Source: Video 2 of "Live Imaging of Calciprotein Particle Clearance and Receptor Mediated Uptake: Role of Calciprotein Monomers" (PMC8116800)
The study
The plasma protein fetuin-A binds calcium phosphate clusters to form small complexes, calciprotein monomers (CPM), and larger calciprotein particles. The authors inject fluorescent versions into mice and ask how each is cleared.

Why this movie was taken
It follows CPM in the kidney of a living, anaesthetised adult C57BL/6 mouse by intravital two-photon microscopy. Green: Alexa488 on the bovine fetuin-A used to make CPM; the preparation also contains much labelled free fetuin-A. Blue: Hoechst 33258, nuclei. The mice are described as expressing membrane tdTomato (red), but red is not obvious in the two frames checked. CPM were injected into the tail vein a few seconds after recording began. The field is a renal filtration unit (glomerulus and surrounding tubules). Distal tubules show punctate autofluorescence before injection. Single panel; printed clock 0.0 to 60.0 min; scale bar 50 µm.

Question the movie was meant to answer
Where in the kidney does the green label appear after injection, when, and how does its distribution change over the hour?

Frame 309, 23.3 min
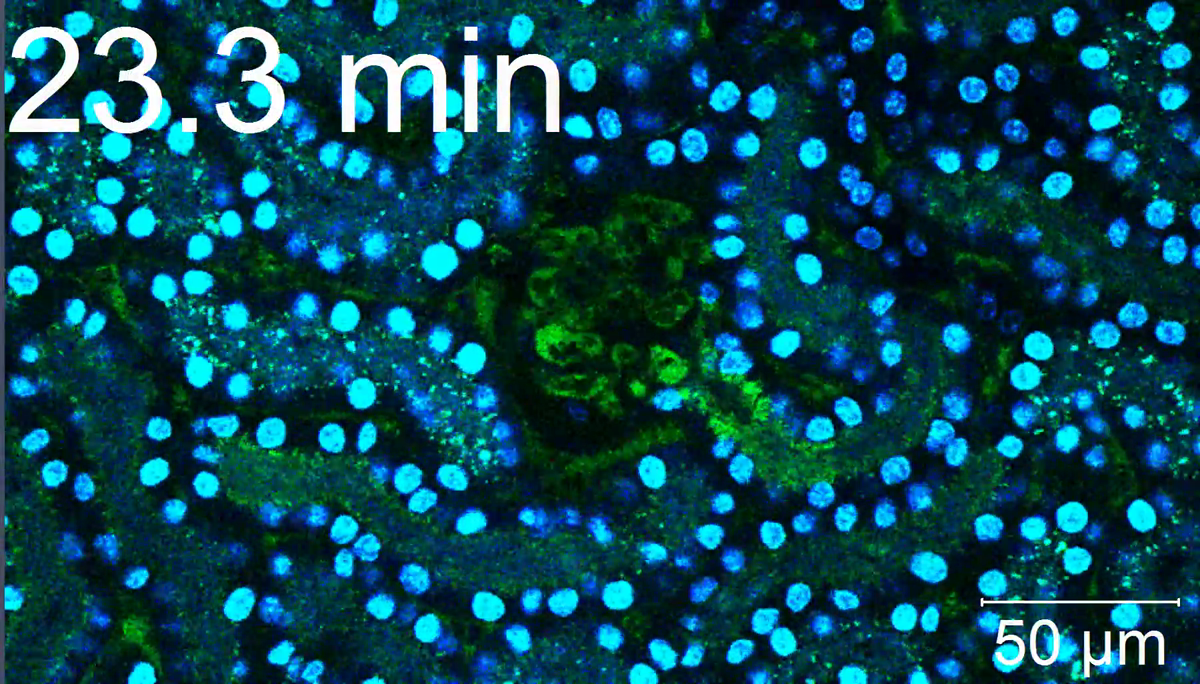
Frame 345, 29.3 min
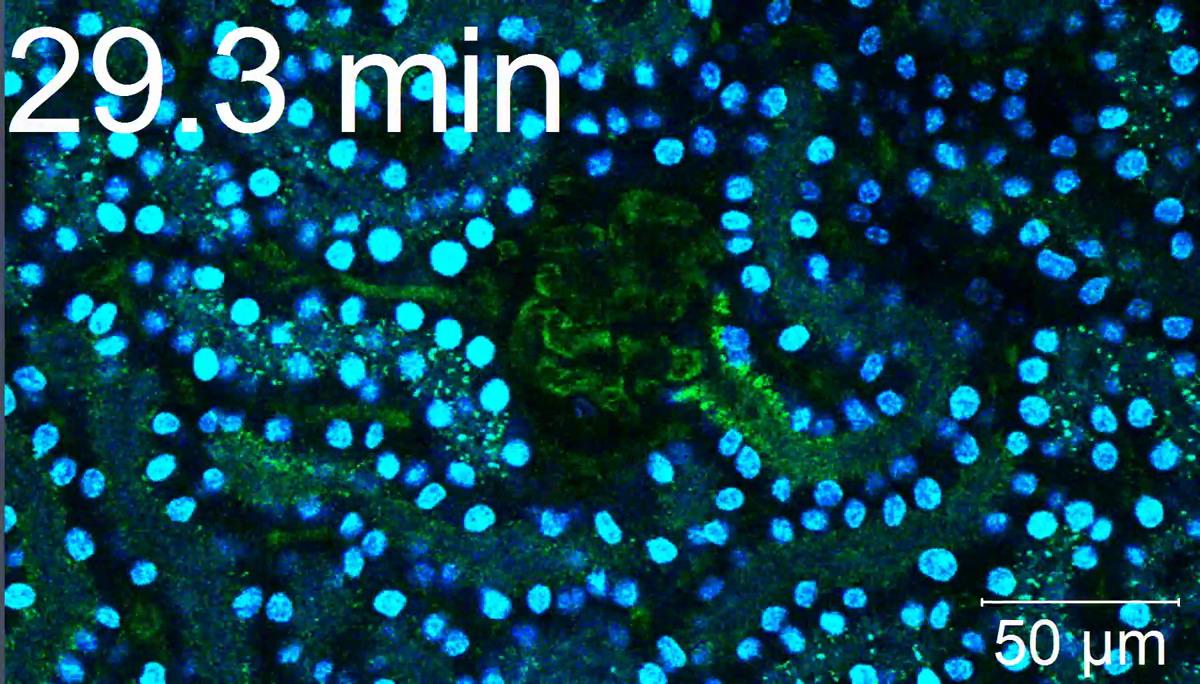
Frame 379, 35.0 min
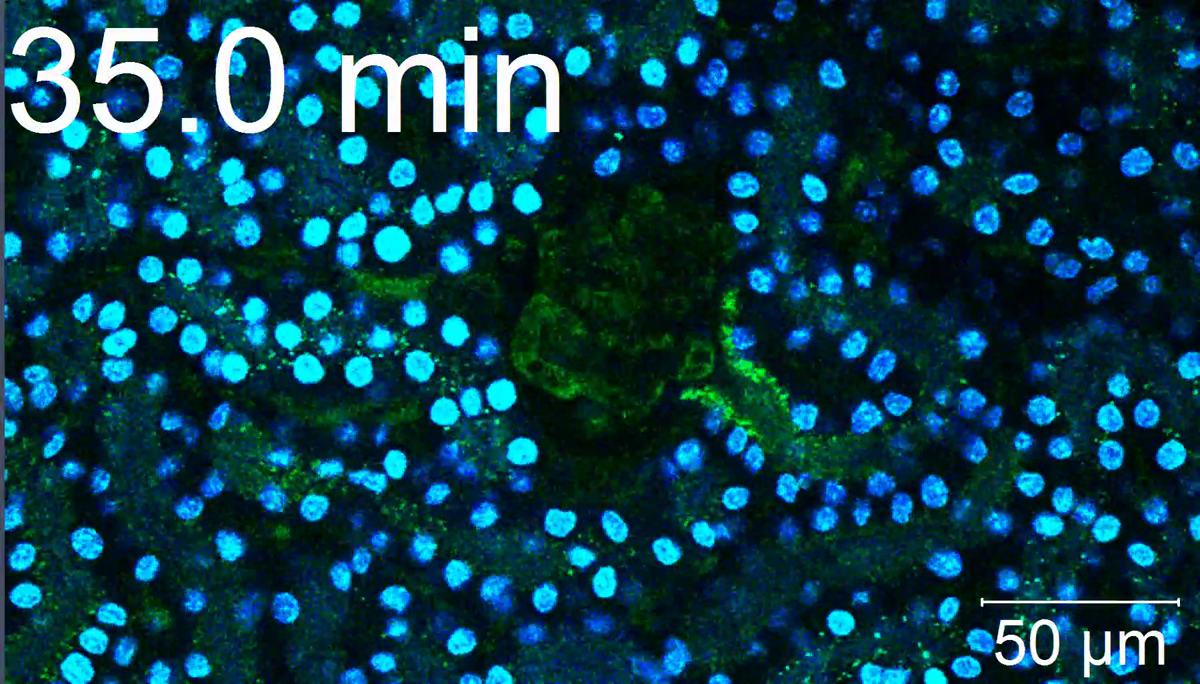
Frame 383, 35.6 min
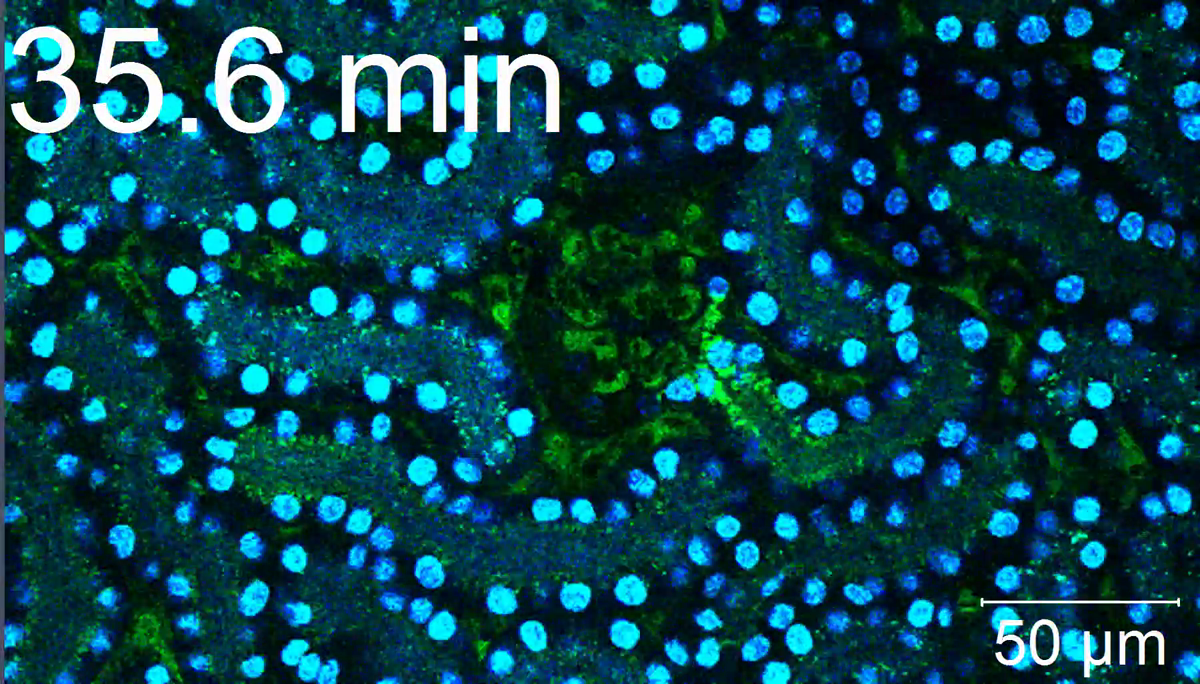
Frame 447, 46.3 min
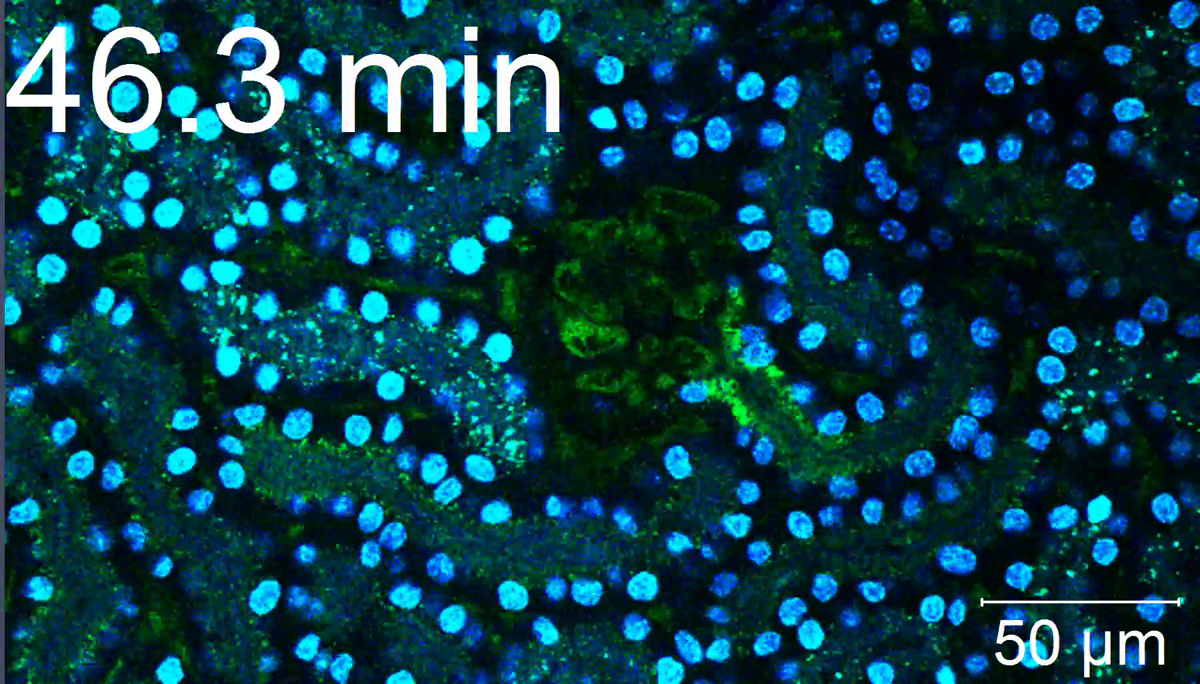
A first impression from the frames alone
Capture at the tubule mouth levels off after about 23 min although labelled plasma still perfuses the filter. Seen: the apical bands rise until about 23 min, then stay much the same to 60 min. The tuft stays labelled and is only modestly dimmer at the end, much of which may be depth drift. Inference: if the circulating label were uniformly filterable and the cells retained it, the bands should keep growing. A plateau suggests that a small, rapidly filtered fraction (CPM, fragments or another small species) was used up, leaving poorly filtered protein in plasma. Alternatives are uptake balanced by degradation, fallen filtration after the lumens closed, receptor saturation, or display saturation. This bears directly on whether CPM and free fetuin-A are handled differently.

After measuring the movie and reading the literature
Tubule-entrance filling slows; cause undetermined
In one living mouse kidney, injected fluorescent fetuin-A gathers where the tubule leaves the filter and brightens much more slowly after about 23 minutes, but whether it truly stops, and why, cannot be decided from this drifting, dimming and partly clipped movie.

Cells at the start of the proximal tubule capture protein that passes the glomerular filter. The first reader saw this capture level off at about 23 min while capillaries stayed green, and suggested that a small filterable fraction had run out.

The limits come first. This is one tubule mouth in one mouse; no second dose, plasma sizing or raw intensities exist to test the cause; and a complete plateau depends on how dimming is handled. Uncorrected, the mouth rises 2.2 units per minute at 14.5-22 min and then falls by 0.3-0.7 per minute in later stretches of stable focus. Divided by tissue blue, it rises a further 43% from 23 to 58 min, about a quarter of the earlier rate, with a constant tuft. Nuclear blue barely falls, so that correction may be too large. Depth-matched blocks, mostly 25-34 against 47 min, give 0.98-1.10 after correction, where the same method finds 1.56 across 15-22 min. Focus drift with a reset at 35.3-35.6 min makes the raw trace a sawtooth, and 3-8% of band pixels are near the display ceiling from 30 min. A sharp slowing is therefore seen; a true stop is not established.

The cause is untested. Constant input with full retention fits badly, while turnover and exhaustion fit equally (2.11 and 2.17). Turnover is favoured mildly: the next tubule bend loses label, though mostly before 30 min, leupeptin raises fetuin-A signal in the authors' sections, and S1 cells are known to degrade filtered proteins. CPM-specific exhaustion is disfavoured because in movie 3 free fetuin-A alone shows the same slowing in 2 of 2 tubules and still labels them at 40 min. In movie 1 the mouth rises to 64 min in raw signal, but is flat after about 28 min relative to its autofluorescent control. Lumen closure by about 11.5 min does not coincide with the slowing, but filtration was not measured.

The source paper already says this junction stays bright while capillaries and downstream tubule fade, plots a 20-min Bowman-space plateau in movie 1, and infers continuous filtration. What is left as new is a checked mouth trace and an untested idea. A second dose at 30 min, with and without leupeptin and in unsaturated stacks, would separate them: exhaustion predicts a renewed rise after the dose, turnover a continuing rise when proteolysis is blocked.

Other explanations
1. A small rapidly filtered fraction was used up (first reader), about 15%. FOR: fits as well as turnover (lifetime 11-21 min depending on correction); CPM is about 10-16% of the protein; Bowman-space plateau at 20 min. AGAINST: free fetuin-A, most of the same preparation, labels 2 of 2 tubules to 40 min and slows in the same way, so slowing is not specific to CPM; corrected mouth signal still rises. Not excluded, because free-protein input could be small at this mouth.
2. Optical limits alone (dimming plus clipping), about 20%. FOR: tissue-blue correction restores a 43% rise. AGAINST: even corrected, the rate falls from about 2 to about 0.5 per min; depth-matched 0.98-1.10 against a 1.56 positive control.
3. Fallen filtration after lumens closed, about 15%. FOR: dark lumen-like area in the bend goes from 9% at 2.4-3.1 min to 0 by 11.5. AGAINST: mouth slope was similar before and after closure (2.30±0.45 and 2.18±0.13), so closure does not coincide with slowing. Dark area also depends on label and depth; filtration rate was not measured.
4. Receptor saturation: untested; included in the remainder.

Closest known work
PMC8116800 (source, opened): same movie; persistent junction signal, falling capillaries and downstream label, and a 20-min Bowman-space plateau. Left as new: only a mouth trace with drift, clipping and dimming checks, and the untested exhaustion idea.
PMC9522658 (passages opened): nearest other paper; labelled lactoglobulin and beta2-microglobulin in live mice, filtration and S1 uptake complete by 10 min, then degradation and fragment release. Same: early S1 capture then processing. Differs: small proteins, no CPM or fetuin-A.
PMC9255719 (not opened, abstract only): review of albumin uptake and breakdown.

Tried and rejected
Drift alone: rejected by stable-focus slopes and depth-matched pairs. Bleed-through factor: ratio 0.90-0.91 for 0 to 1.0. Repeated frames: none found. Kinetic fits to choose a cause: inconclusive on all versions.
Corrected from my first version: I called movie 3 almost linear, but 2 of 2 tubules slow; I said mouth uptake was fastest after lumen closure, but the rates before and after are alike; I put corrected growth at up to 10%, but over the full hour tissue-blue correction gives 43%; and I described movie 1 as only ambiguous, whereas relative to its control it is flat after about 28 min.

